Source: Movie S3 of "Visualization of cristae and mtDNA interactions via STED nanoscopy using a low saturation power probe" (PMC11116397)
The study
The authors made a fluorescent dye, HBmito Crimson, for the mitochondrial inner membrane, and use it in living cultured cells to film the inner membrane and its folds (cristae) by STED super-resolution microscopy, together with mitochondrial DNA (mtDNA).

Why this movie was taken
It is one of several close-up time-lapses used to look at mitochondrial dynamics alongside mtDNA position. No drug treatment is described for it. The cell line is not stated for this movie; live imaging elsewhere in the paper uses COS7 cells. Magenta: HBmito Crimson, inner membrane including cristae, imaged by STED and deconvolved. Green: SYBR Gold, a nucleic acid dye used to mark mtDNA, imaged by ordinary confocal, so green spots look larger than their true size. Single merged panel. The printed clock runs from 00:00 to 01:14, apparently minutes:seconds. Scale bar 1 µm. A white arrow added by the authors marks the place of interest.

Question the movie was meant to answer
How do the mitochondria near the arrow, their inner membrane and their mtDNA behave over time, and where does the mtDNA lie?

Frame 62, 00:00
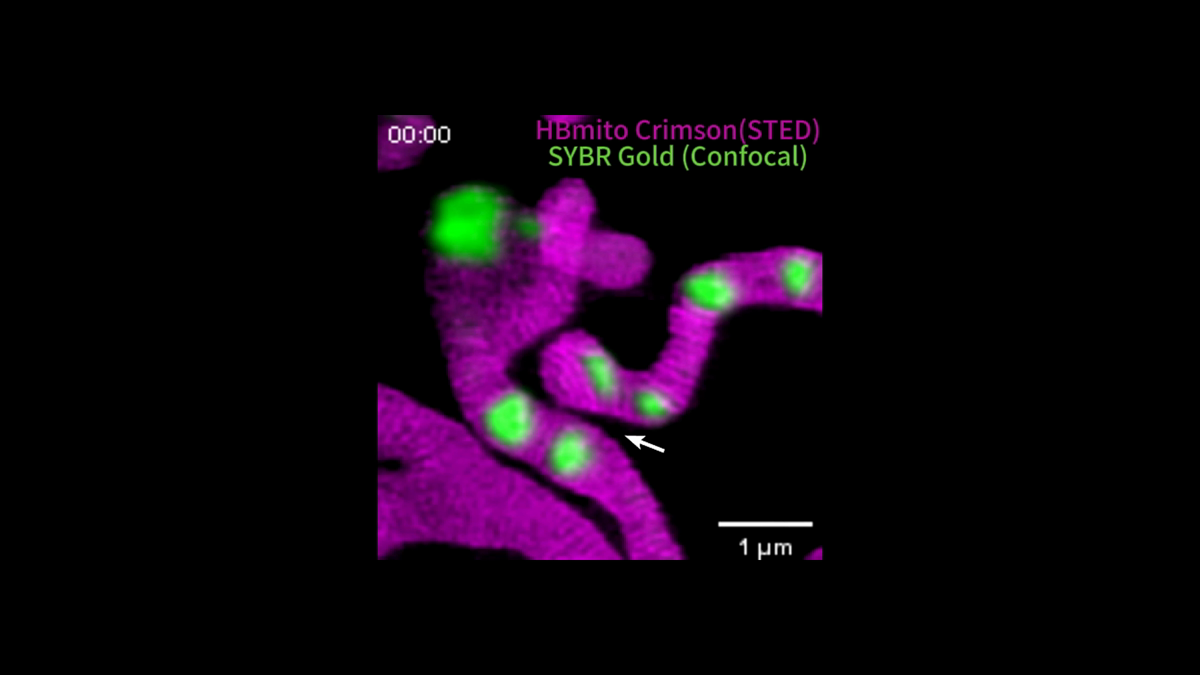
These mitochondria carry out oxidative phosphorylation on an inner membrane folded into cristae, which HBmito Crimson resolves here as fine stripes. Their matrix holds mtDNA packed into nucleoids, marked by SYBR Gold; in other work nucleoids are about 100 nm across, so the confocal spots overstate their size. Mitochondria continually move, fuse and divide. Fusion needs mitofusins to join the outer membranes and OPA1 to join the inner ones, while DRP1 drives division, often near nucleoids. The movie asks how membrane and mtDNA behave together over about a minute.

At the start the organelles look intact. The hooked tubule carries closely stacked cristae across its long axis, and its nucleoids are spaced along it, including one near its blunt tip and one at the lower bend. The tip nucleoid is elongated roughly parallel to the neighbouring cristae, as if confined between them. At the arrow, a thin unstained gap separates this tubule from a neighbour carrying two nucleoids, so their inner membranes are not continuous here. The outer membranes are unlabelled and could already be touching or tethered. Such closeness would permit fusion, but one frame cannot distinguish that from chance contact. The neighbour's swollen far end holds a much larger SYBR Gold signal, possibly clustered or enlarged nucleoids.

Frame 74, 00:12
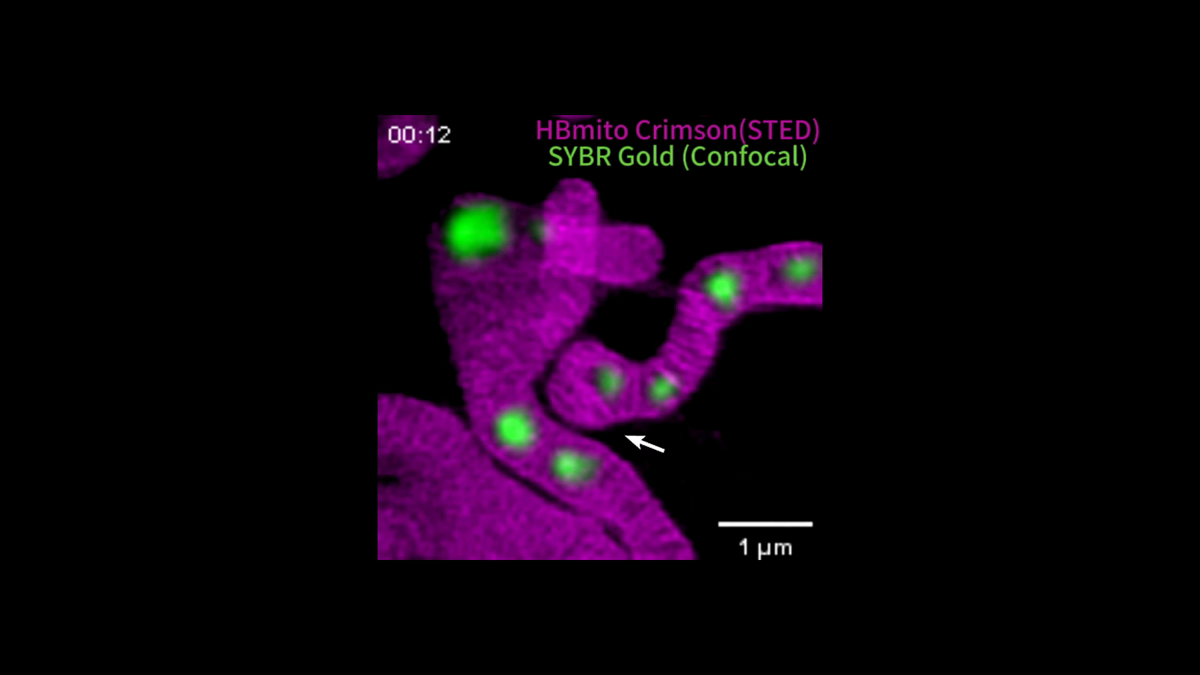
The hooked mitochondrion is bending and reshaping beside its neighbour, but the two have not fused. Its tip becomes broader and rounder, and the neighbour's concave flank fills out toward it: that flank moves about 0.35 µm at its deepest point, while the facing edge of the tip shifts only about 0.1 µm, and in the same direction. The close nesting therefore comes mainly from the neighbour, not from the tip advancing. The hook's lower bend lifts about 0.2 µm and opens the space by the arrow. A thin unstained gap, about 0.1 µm, still separates their inner membranes. Motor pulling, membrane tension or contact with other organelles could drive this; the movie labels none of them.

The nucleoids travel with their own stretch of tubule. The bend nucleoid rises with the bend, and the order along the tubule is unchanged, consistent with tethering or with cristae limiting diffusion. Transverse cristae persist in the upright limb, while those in the tip run obliquely, so the folds accommodate bending without visible loss.

The tip nucleoid now looks rounder, which weakens the idea of fixed confinement between cristae, though it may have tilted. SYBR Gold is dimmer in most spots, probably from bleaching or focus rather than mtDNA loss.

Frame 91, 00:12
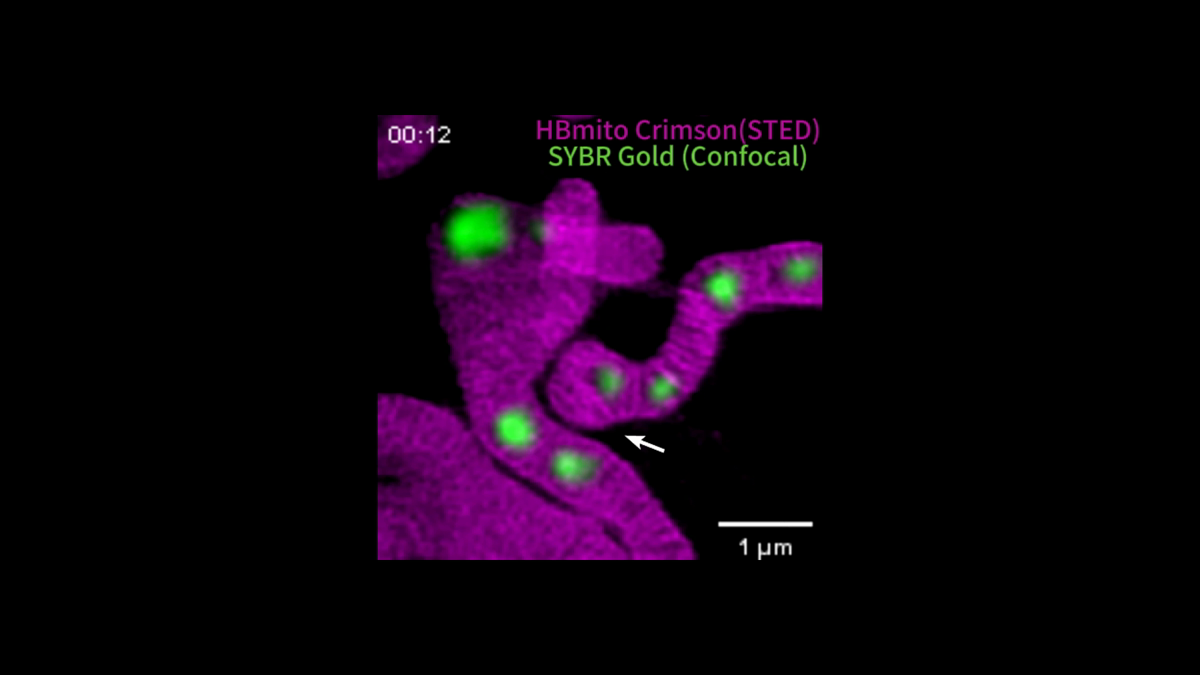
The clock still reads 00:12 and both channels are unchanged, so this is the same recorded moment held on screen. It shows no new behaviour, and the stillness does not mean that the mitochondria have paused or formed a stable tether.

The held view does help with where the mtDNA lies. In the hooked mitochondrion, the tip nucleoid sits beside a small patch with little HBmito Crimson, probably a pocket of matrix between cristae, and a few transverse folds separate it from the bend nucleoid. This fits nucleoids occupying matrix spaces between cristae, and keeps loose confinement possible even though the tip nucleoid has become rounder. The confocal blur of SYBR Gold prevents a firm placement. The tip and its neighbour still have separate inner membranes, so there is no evidence here of fusion or of mtDNA passing between them.

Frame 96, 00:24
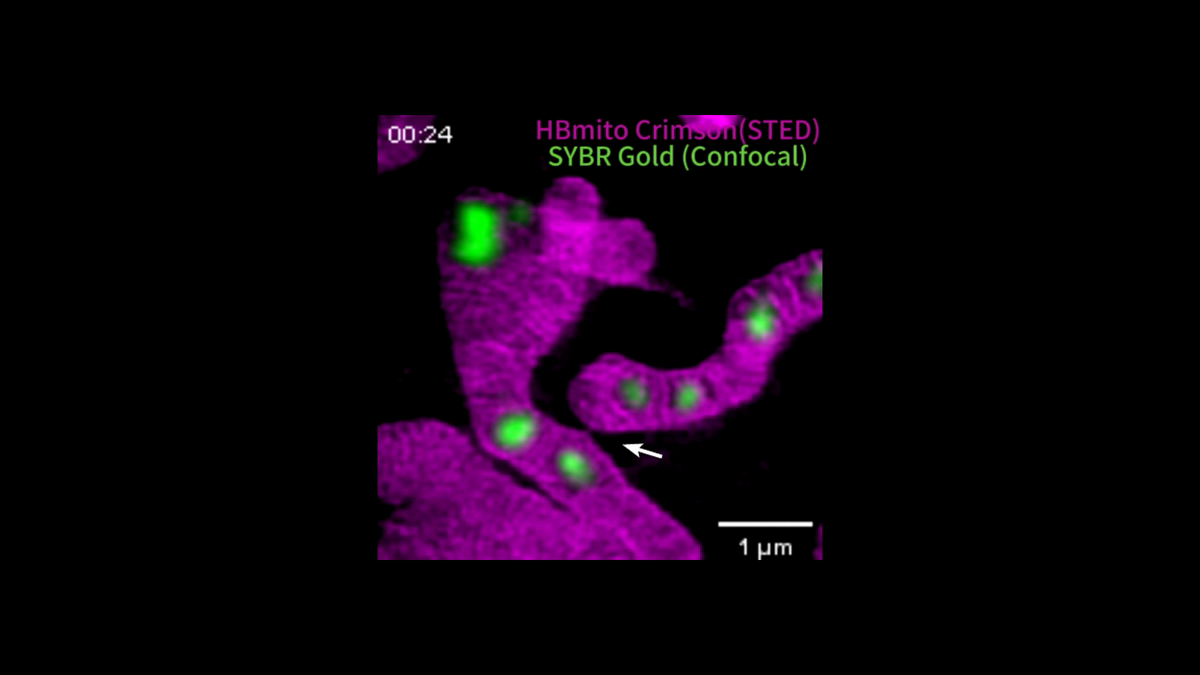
The hooked mitochondrion is unbending and drawing back from its neighbour, so most of the close nesting at 00:12 was reversible apposition. Its tip leaves the concave flank by about 0.2 µm, but its lower corner stays within about 0.1 µm of the neighbour near the arrow, so a tether or an early step toward fusion at that corner cannot be excluded. The upper bend moves nearly 0.6 µm in 12 s, probably carried by a motor or a moving organelle contact. It does not simply stretch the hook, because the limb between the bend and upper nucleoids shortens from about 1.25 to 1.1 µm and widens slightly, as if compressed or tilted. A fine strand from the overlapping mitochondrion, which had reached toward that bend, now ends freely; whether it was a tether is unclear.

The mtDNA rides with the membrane. The tip and bend nucleoids shift together, stay about 0.6 µm apart and still have transverse cristae between them, which strengthens the case for loose confinement. Around the upper nucleoid, folds now look more widely spaced, perhaps through tilt or local stretching. The neighbour's two nucleoids hardly move, and its large SYBR Gold signal elongates, fitting a cluster rather than one nucleoid.

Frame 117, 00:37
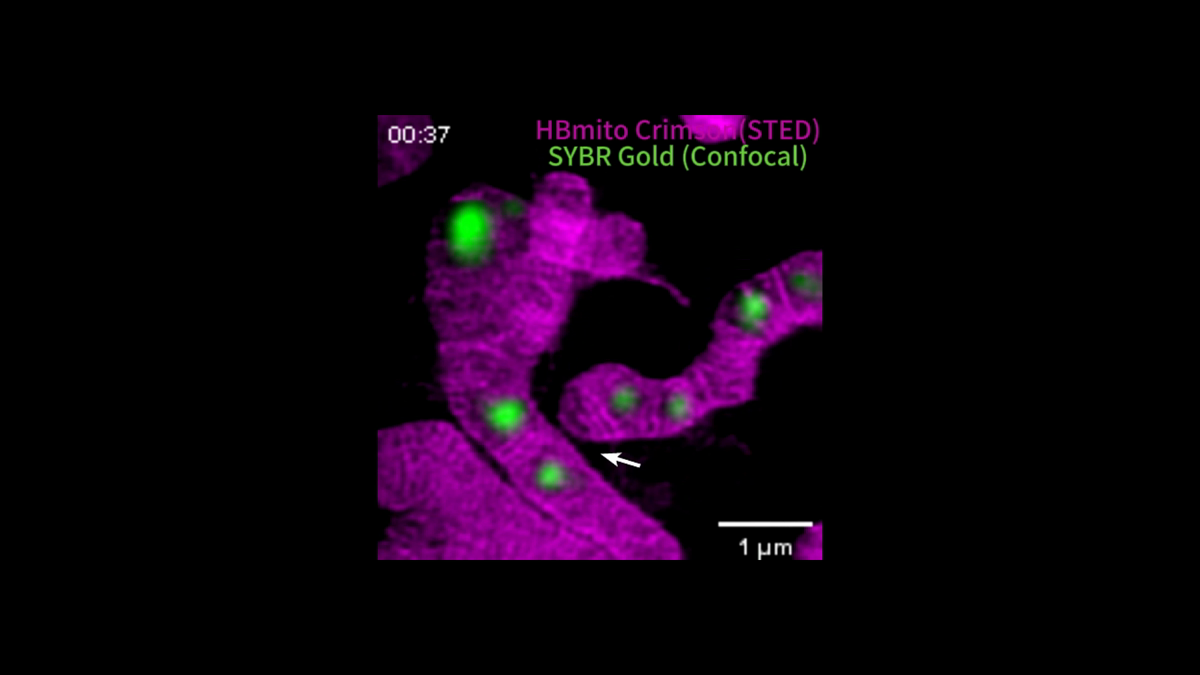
The hooked mitochondrion stops retreating, and its tip follows the neighbour as that organelle straightens and shifts away by 0.2-0.3 µm near its lower nucleoid. Their inner membranes stay separated by a narrow gap, so this is still apposition without visible fusion. The shared movement could mean an outer-membrane tether, but the overlapping mitochondria shift the same way by about 0.1 µm, so common cytoskeletal pulling or cytoplasmic flow is as likely. Their thin strand lengthens while its far end stays put, suggesting that end is anchored rather than truly free.

The hook's upright limb lengthens again: the bend and upper nucleoids separate from about 1.1 to 1.35 µm, with stacked transverse cristae between them. This restores the spacing seen at 00:00, so the limb has recovered from its shortening at 00:24 rather than been stretched to a new length. The tip and bend nucleoids stay 0.6 µm apart, so mtDNA again follows its local membrane. The neighbour's nucleoids also ride with its straightening. The large SYBR Gold signal is now oval, which weakens its earlier elongation as evidence for a cluster.

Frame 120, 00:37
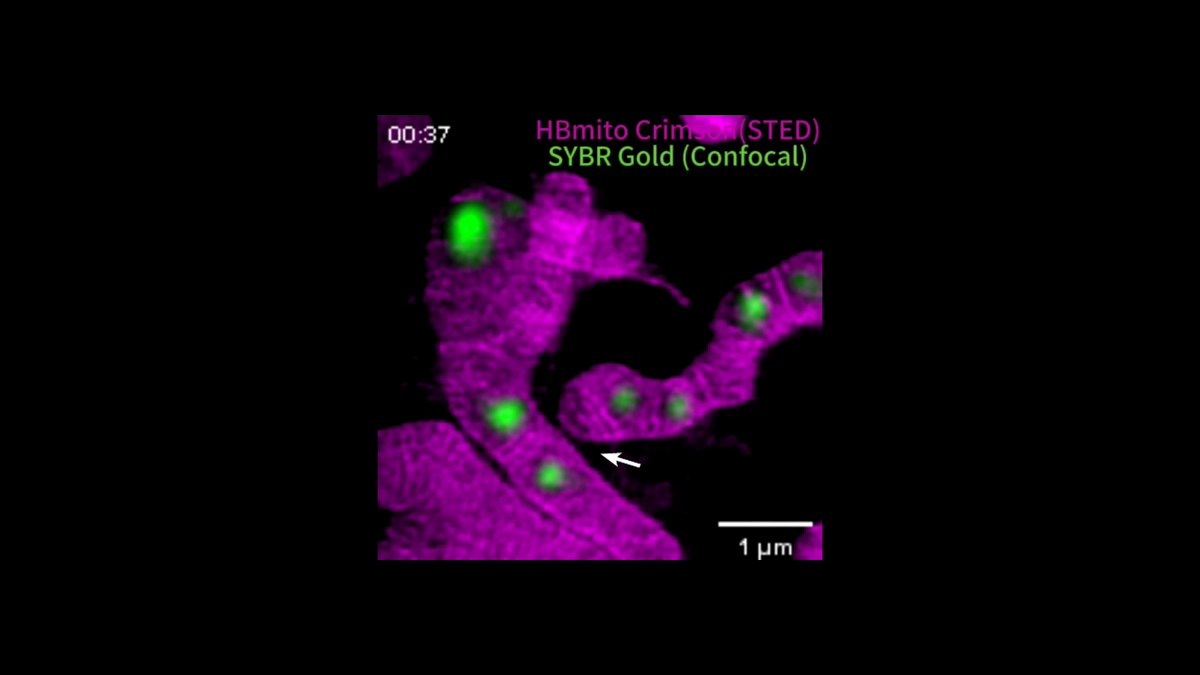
The clock still reads 00:37 and both channels are unchanged, so this is the same recorded moment held on screen. It gives no evidence that the mitochondria have paused, or for or against a tether.

The held view adds some spatial context. The neighbour also runs closely alongside a large mitochondrion on its other flank, again with a thin gap between their inner membranes. Close packing without inner-membrane fusion is therefore not special to the arrow site, which makes crowding a reasonable alternative to a dedicated tether there.

In the neighbour, folds cross the tubule between its two nucleoids. In the hook, prominent transverse cristae separate the upper nucleoid from the next one along the limb. Both fit mtDNA lying in matrix spaces between groups of cristae. The visible part of the large mitochondrion has dense folds but no clear SYBR Gold spot, so cristae can fill long stretches without a nearby nucleoid, although its mtDNA may lie out of focus or outside the field.

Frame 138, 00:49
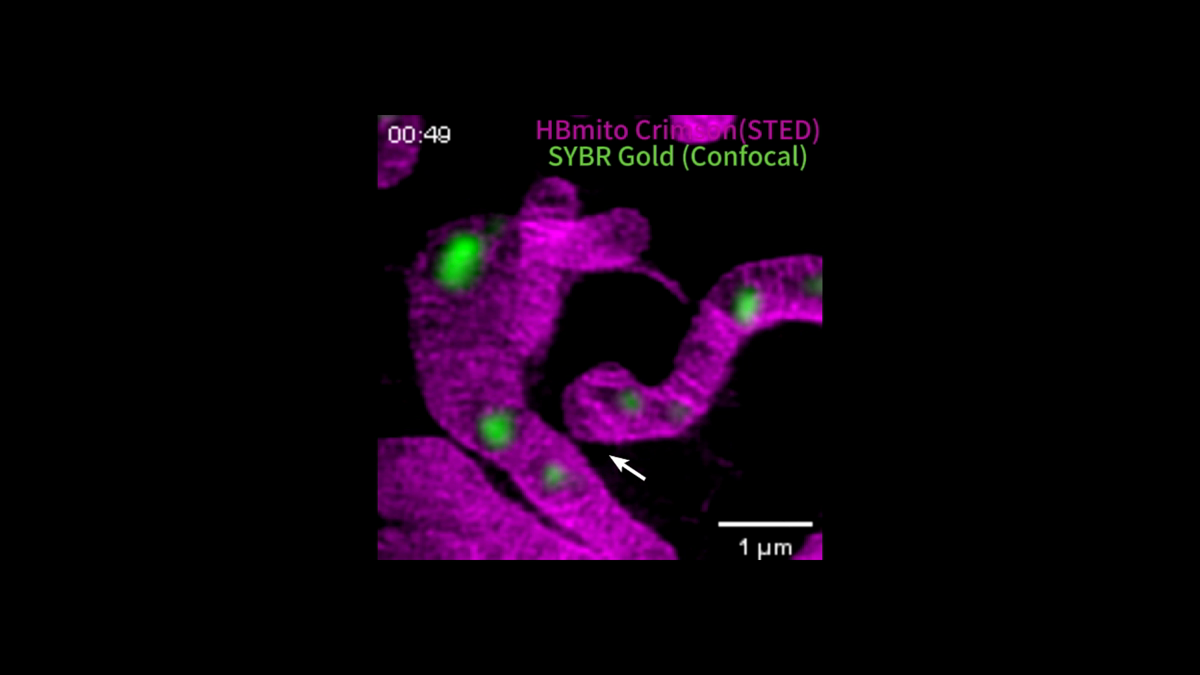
The neighbour now does most of the moving: its swollen end bows outward and shortens, bringing its large SYBR Gold signal about 0.15 µm closer to the next nucleoid. That signal moves about 0.3 µm with the end and tilts, as expected if the mtDNA is carried by the deforming matrix. The gap to the large mitochondrion on its other flank widens, so that packing was temporary.

At the arrow, the hook's tip barely moves, and only a narrow gap is visible at its lower corner. No clear inner-membrane fusion has occurred. Persistence while both partners reshape makes a weak tether somewhat more plausible, but still unproven.

The hook's limb straightens while keeping its transverse cristae. The bend and upper nucleoids stay about 1.35 µm apart, so the limb swings into a new shape without measurable stretching. The thin strand's end stays put while the limb swings back close to it, supporting anchoring. Beside the tip nucleoid, the poorly stained pocket is clearer, bordered by arched folds, which fits mtDNA in a matrix space. The bend nucleoid fades over intact membrane, probably through focus or bleaching.

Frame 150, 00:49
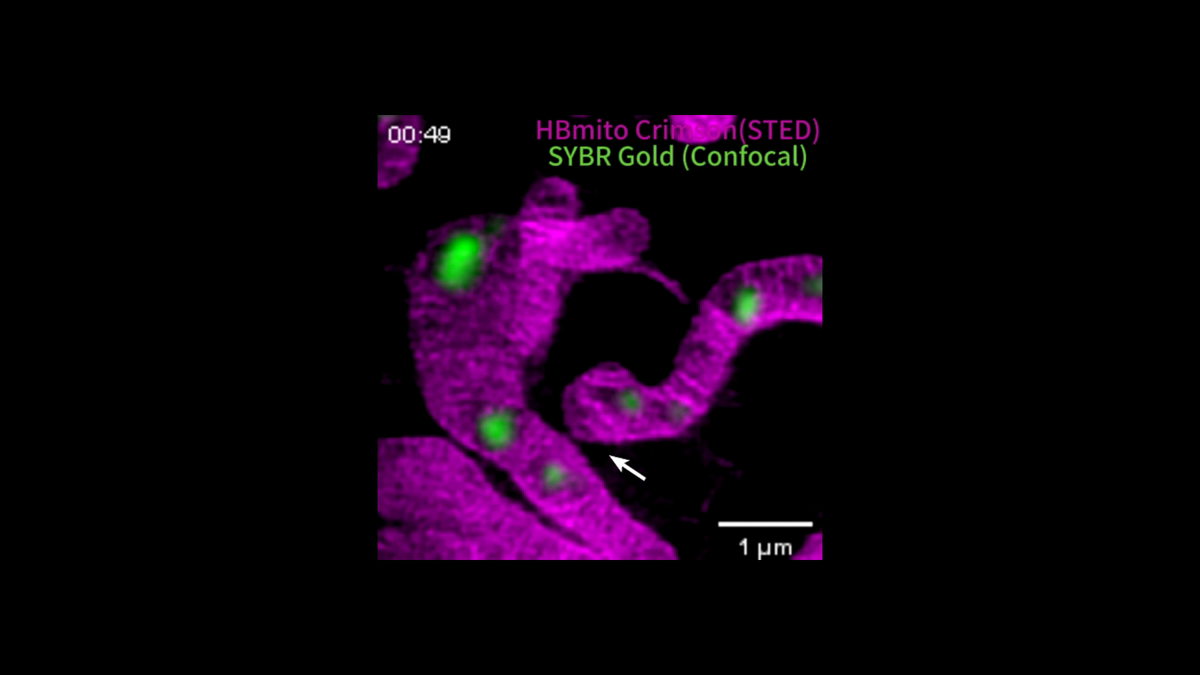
The clock still reads 00:49 and neither channel changes, so this is the same recorded moment held on screen. It adds no evidence that the mitochondria have paused or that the contact is stable.

The held view does refine where the mtDNA lies. The neighbour's lower nucleoid, like the hook's tip nucleoid, sits at the edge of a small pocket with little HBmito Crimson, bounded by curved inner membrane. Finding this in two separate mitochondria makes it more likely that nucleoids occupy matrix spaces where cristae part or bend around them. The confocal blur of SYBR Gold still prevents exact placement, and the tip has poorly stained patches without a SYBR Gold spot, so such a space need not hold detectable mtDNA.

At the arrow, the hook's lower corner comes so close to the neighbour that the gap is barely resolved. Both edges keep their own outline and no shared cristae cross between them, so close apposition remains the safest reading, with outer-membrane contact possible but unseen.

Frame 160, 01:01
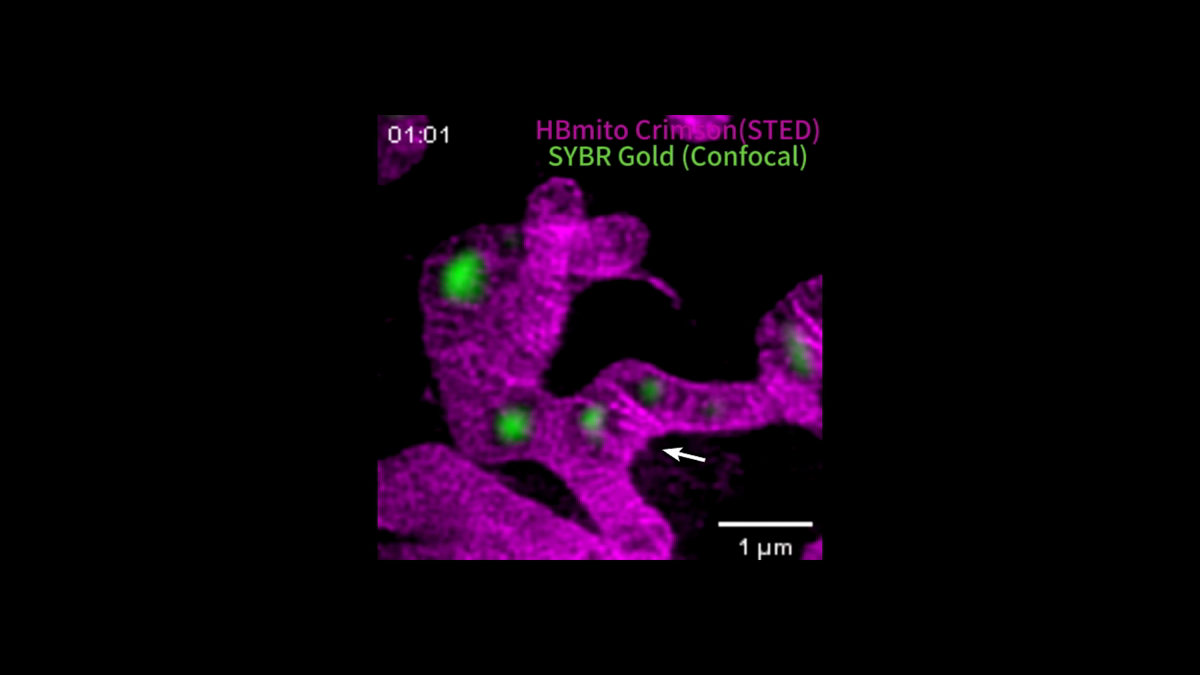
The hook's tip appears to have fused with its neighbour's side between 00:49 and 01:01, making a new branch point. The gap at the arrow is gone, and HBmito Crimson staining now runs across a three-way junction. The hook's two end nucleoids move 0.25-0.35 µm away from the neighbour's former position, and the neighbour kinks after them, carrying its lower nucleoid about 0.7 µm and opening a wide space beside the large mitochondrion. This is what a mechanically joined partner under tension would do. Mitofusins and then OPA1 probably drove the fusion, though neither is labelled. Overlap in projection remains possible, but the pulled-out neighbour and lost outlines argue against it.

Closely stacked oblique folds fill the junction. The hook's tip already carried folds of similar slant at similar distances from its nucleoid, so many are probably its own cristae, carried in. The hook's tip nucleoid and the neighbour's lower nucleoid come from about 1.1 to 0.7 µm apart and now flank the branch point, so it holds mtDNA from both partners simply because each brought a nucleoid near the contact. They stay on opposite sides of the stack, so the mtDNA has not visibly mixed. The hook's upper nucleoid lengthens parallel to nearby folds, again suggesting confinement.

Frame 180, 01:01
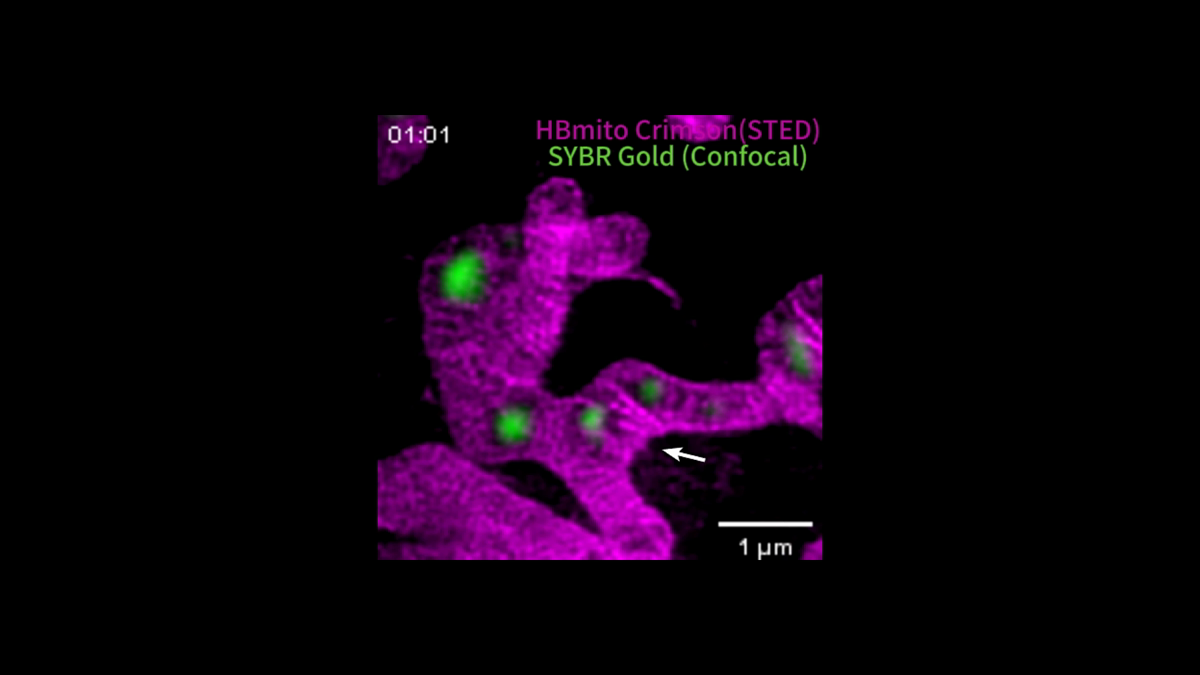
The clock still reads 01:01 and neither channel changes, so this is the same recorded moment held on screen. It does not show that the new junction is stable.

The held view sharpens what the junction could be. The oblique folds end near the arrow, and the strongest lie 0.3-0.4 µm from the hook's tip nucleoid, about where the tip's own oblique folds lay before contact. Most are therefore probably the hook's cristae. Some, most likely those nearest the neighbour's nucleoid, could instead be the two boundary membranes pressed flat together. Outer membranes may therefore have merged while the inner ones still form a partition, an intermediate that is possible because the two steps can be uncoupled in purified mitochondria (reviewed in PMC7299343). The case for joining still holds, but full inner-membrane and matrix continuity is not shown.

The neighbour's lower nucleoid lies beside a poorly stained pocket next to this stack, and the hook's tip nucleoid lies in another beyond it. This again fits mtDNA in matrix spaces; in HeLa cells nucleoids likewise occupy gaps between groups of cristae (PMC6712041). Folds or a partition could limit mixing.

